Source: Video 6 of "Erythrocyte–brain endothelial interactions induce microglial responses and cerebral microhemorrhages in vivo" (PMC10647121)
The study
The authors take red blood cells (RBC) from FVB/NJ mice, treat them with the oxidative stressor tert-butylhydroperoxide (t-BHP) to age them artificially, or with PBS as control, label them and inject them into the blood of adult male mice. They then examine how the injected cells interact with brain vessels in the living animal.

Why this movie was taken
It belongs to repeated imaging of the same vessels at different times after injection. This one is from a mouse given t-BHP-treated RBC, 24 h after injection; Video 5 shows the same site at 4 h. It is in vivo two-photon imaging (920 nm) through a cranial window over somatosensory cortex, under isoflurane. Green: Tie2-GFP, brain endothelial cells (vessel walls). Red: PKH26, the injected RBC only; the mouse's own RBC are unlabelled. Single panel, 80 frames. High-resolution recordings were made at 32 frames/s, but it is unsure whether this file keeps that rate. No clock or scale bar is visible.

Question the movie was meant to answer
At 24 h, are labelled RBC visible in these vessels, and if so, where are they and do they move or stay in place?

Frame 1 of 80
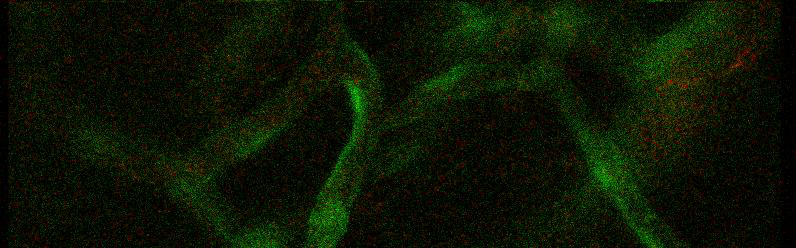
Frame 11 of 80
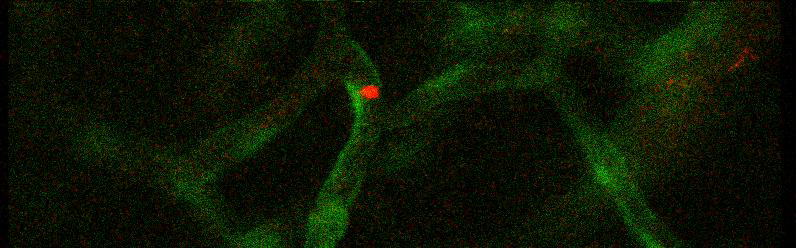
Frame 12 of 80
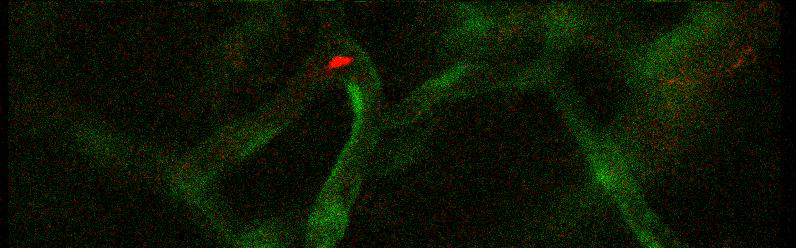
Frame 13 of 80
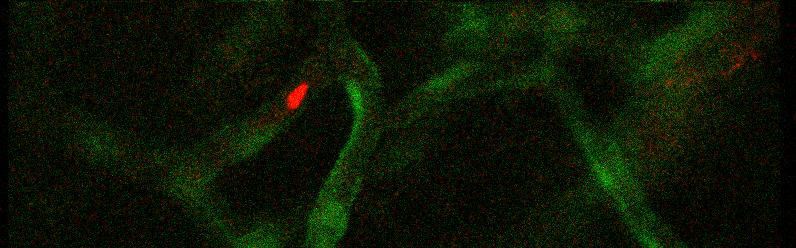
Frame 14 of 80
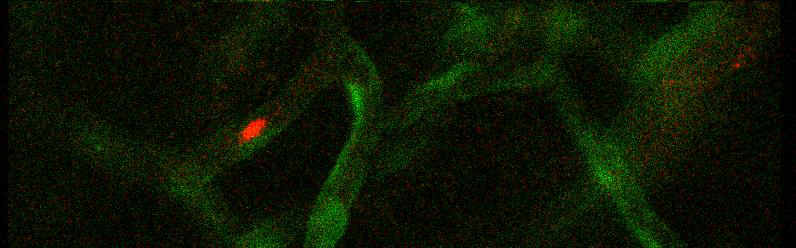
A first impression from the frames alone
One stationary PKH26-channel streak lies roughly along the broad vessel's axis while labelled cells flow past. Seen: a short oblique streak keeps its place through the whole movie. It is not displaced when strong bodies pass at frames 24-25 and 27-28, and it remains when no labelled cell is present. My notes report no clear counterpart at 4 h, but with different focus. Known: oxidised RBC can adhere to endothelium or be engulfed, and perivascular macrophages lie along larger cortical vessels and are often autofluorescent. Inference: retained RBC membrane on or in the wall, PKH26 held by a perivascular phagocyte, or autofluorescence. It is the only compact candidate for retained material, and its elongated shape fits a wall-hugging cell or flattened membrane better than an intact disc. A few seconds cannot decide.

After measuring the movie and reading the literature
Fixed red-dye mark at a brain vessel wall
A day after dye-labelled, artificially aged red blood cells were injected into one mouse, a thin hooked red mark stays fixed at the wall of a larger brain vessel while labelled cells flow past; its colour leans towards leftover dye rather than natural tissue glow, but neither its identity nor what holds it was tested.

What this movie cannot show comes first. There is no pre-injection image, z-stack, spectral measurement or stain for this body, so its identity and what holds it are untested.

What is seen is one body in one movie. At 24 h most injected cells in the field are moving, but a red body at the upper right is fixed in 80 of 80 frames. Its red excess is never below 27 units, where 400 random placements gave a 99.9th percentile of 13.5. It neither drifts nor fades.

The first reader's description needs four corrections. The body is hooked and two-armed. It is not alone: a dimmer fixed patch over the vessel's interior stands out in 59 of 60 quiet frames and is unchanged after a labelled cell crosses it. The cells said to pass without displacing the streak have centres 33-53 px away, so attachment was not challenged. And in the registered 4 h movie a faint fixed red feature lies just outside the same wall within about 12 px, so absence at 4 h cannot be claimed.

The wall seen in green at 4 h runs through the body's position. With 3-5 px registration error and one plane, inside, within and outside the wall cannot be separated.

Colour is the only identity test available. The knot and hook have a green/red contrast of 0.05, like moving labelled cells (about 0); the stem, on the GFP wall, has 0.18. Of 12 fixed specks away from vessels, 9 are much greener (>=0.5). But 2 of 12 are equally red, as are 2 of 8 in the PBS movie and 3 of 10 at 4 h. My first comparison used four chosen specks and looked cleaner than this. Red colour therefore favours retained PKH26 but is not specific to it. I put retained label at about 65%, an autofluorescent perivascular macrophage at about 25% (such cells carry yellow granules), and a paused cell at about 7%. Eighty frames cannot tell a pause from lasting retention.

The paper uses this movie to show a cleared capillary stall and does not mention the body in the passages I read. It does report labelled cells on larger vessel walls (Video 9), beside or outside capillary endothelium, and enveloped by Iba1-positive cells. The group's earlier paper found labelled t-BHP-RBC inside, outside and partly attached to vessels at 24 h. What remains new is one live, unremarked example in a larger vessel. Its use is a caution: "cleared" describes the capillary stall, not every fixed red body in the field. Pre-injection imaging, spectral separation and CD206 staining would decide.

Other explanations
1. Autofluorescent perivascular macrophage (Mato cell / FGP), ~25%. For: hooked shape, wall position, faint 4 h feature nearby, known yellow autofluorescent granules (PMC5423774), and some off-vessel specks in t-BHP and PBS movies are equally red. Against: most specks (9 of 12) are far greener than the knot and hook. This does not exclude redder granules.
2. Slow-moving or briefly paused RBC in the lumen, ~7%. 80 frames, about 2.5 s if 32 frames/s, cannot separate a pause from lasting attachment. Against: centroid fixed within 0.7 px and a shape unlike the passing cells. The same limit applies to the patch.
3. GFP bleed-through or projected wall, <2%: the brightest GFP structures have no matching red, and the hook has no green (-0.07).
4. Image artefact, ~1%: 0 of 80 frames fall within the random-placement range; shape is biological. It lies about 25-50 px from the dark image border.

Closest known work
Nearest: PMC6135875 (opened): PKH26-labelled t-BHP-RBC in Tie2-GFP mice at 24 h were inside, outside, partially outside and partially attached to brain vessels; PBS-RBC stayed inside. Same label, stressor, strain reporter and time. Differs: post mortem confocal, n=2 mice, no flow.
PMC10647121 (source, opened): wall stalls in larger vessels, extravasated and phagocyte-enveloped label. Differs: does not point out this body; extravasation data are post mortem and from capillaries.
PMC10766266 (opened): review; perivascular macrophages phagocytose erythrocyte debris. No live PKH26 imaging of this kind in the passages read.
PMC5423774 (opened): perivascular Mato/FGP cells with yellow autofluorescent vesicles; supports the main rival.
PMC12087298 (not opened, search abstract): non-specific PKH26 particles in EV labelling; a caution.
Left as new: only that one such fixed body is seen live, with flow around it, in a larger vessel of a field captioned as cleared.

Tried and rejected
Chance or noise: rejected, 0 of 80 frames within the null. Drift and bleaching: absent. "Only compact candidate": rejected by the patch. "No 4 h counterpart": weakened by a faint feature outside the registered wall. My own first colour test with four chosen specks overstated the contrast; the unselected count (9 of 12 greener, 2 of 12 as red; PBS movie 2 of 8 as red) lowers my probability for retained label from ~75% to ~65%. An on-vessel speck count is not informative because GFP walls and lumen contribute green or red. Absolute size not claimed: no scale bar in the movie.

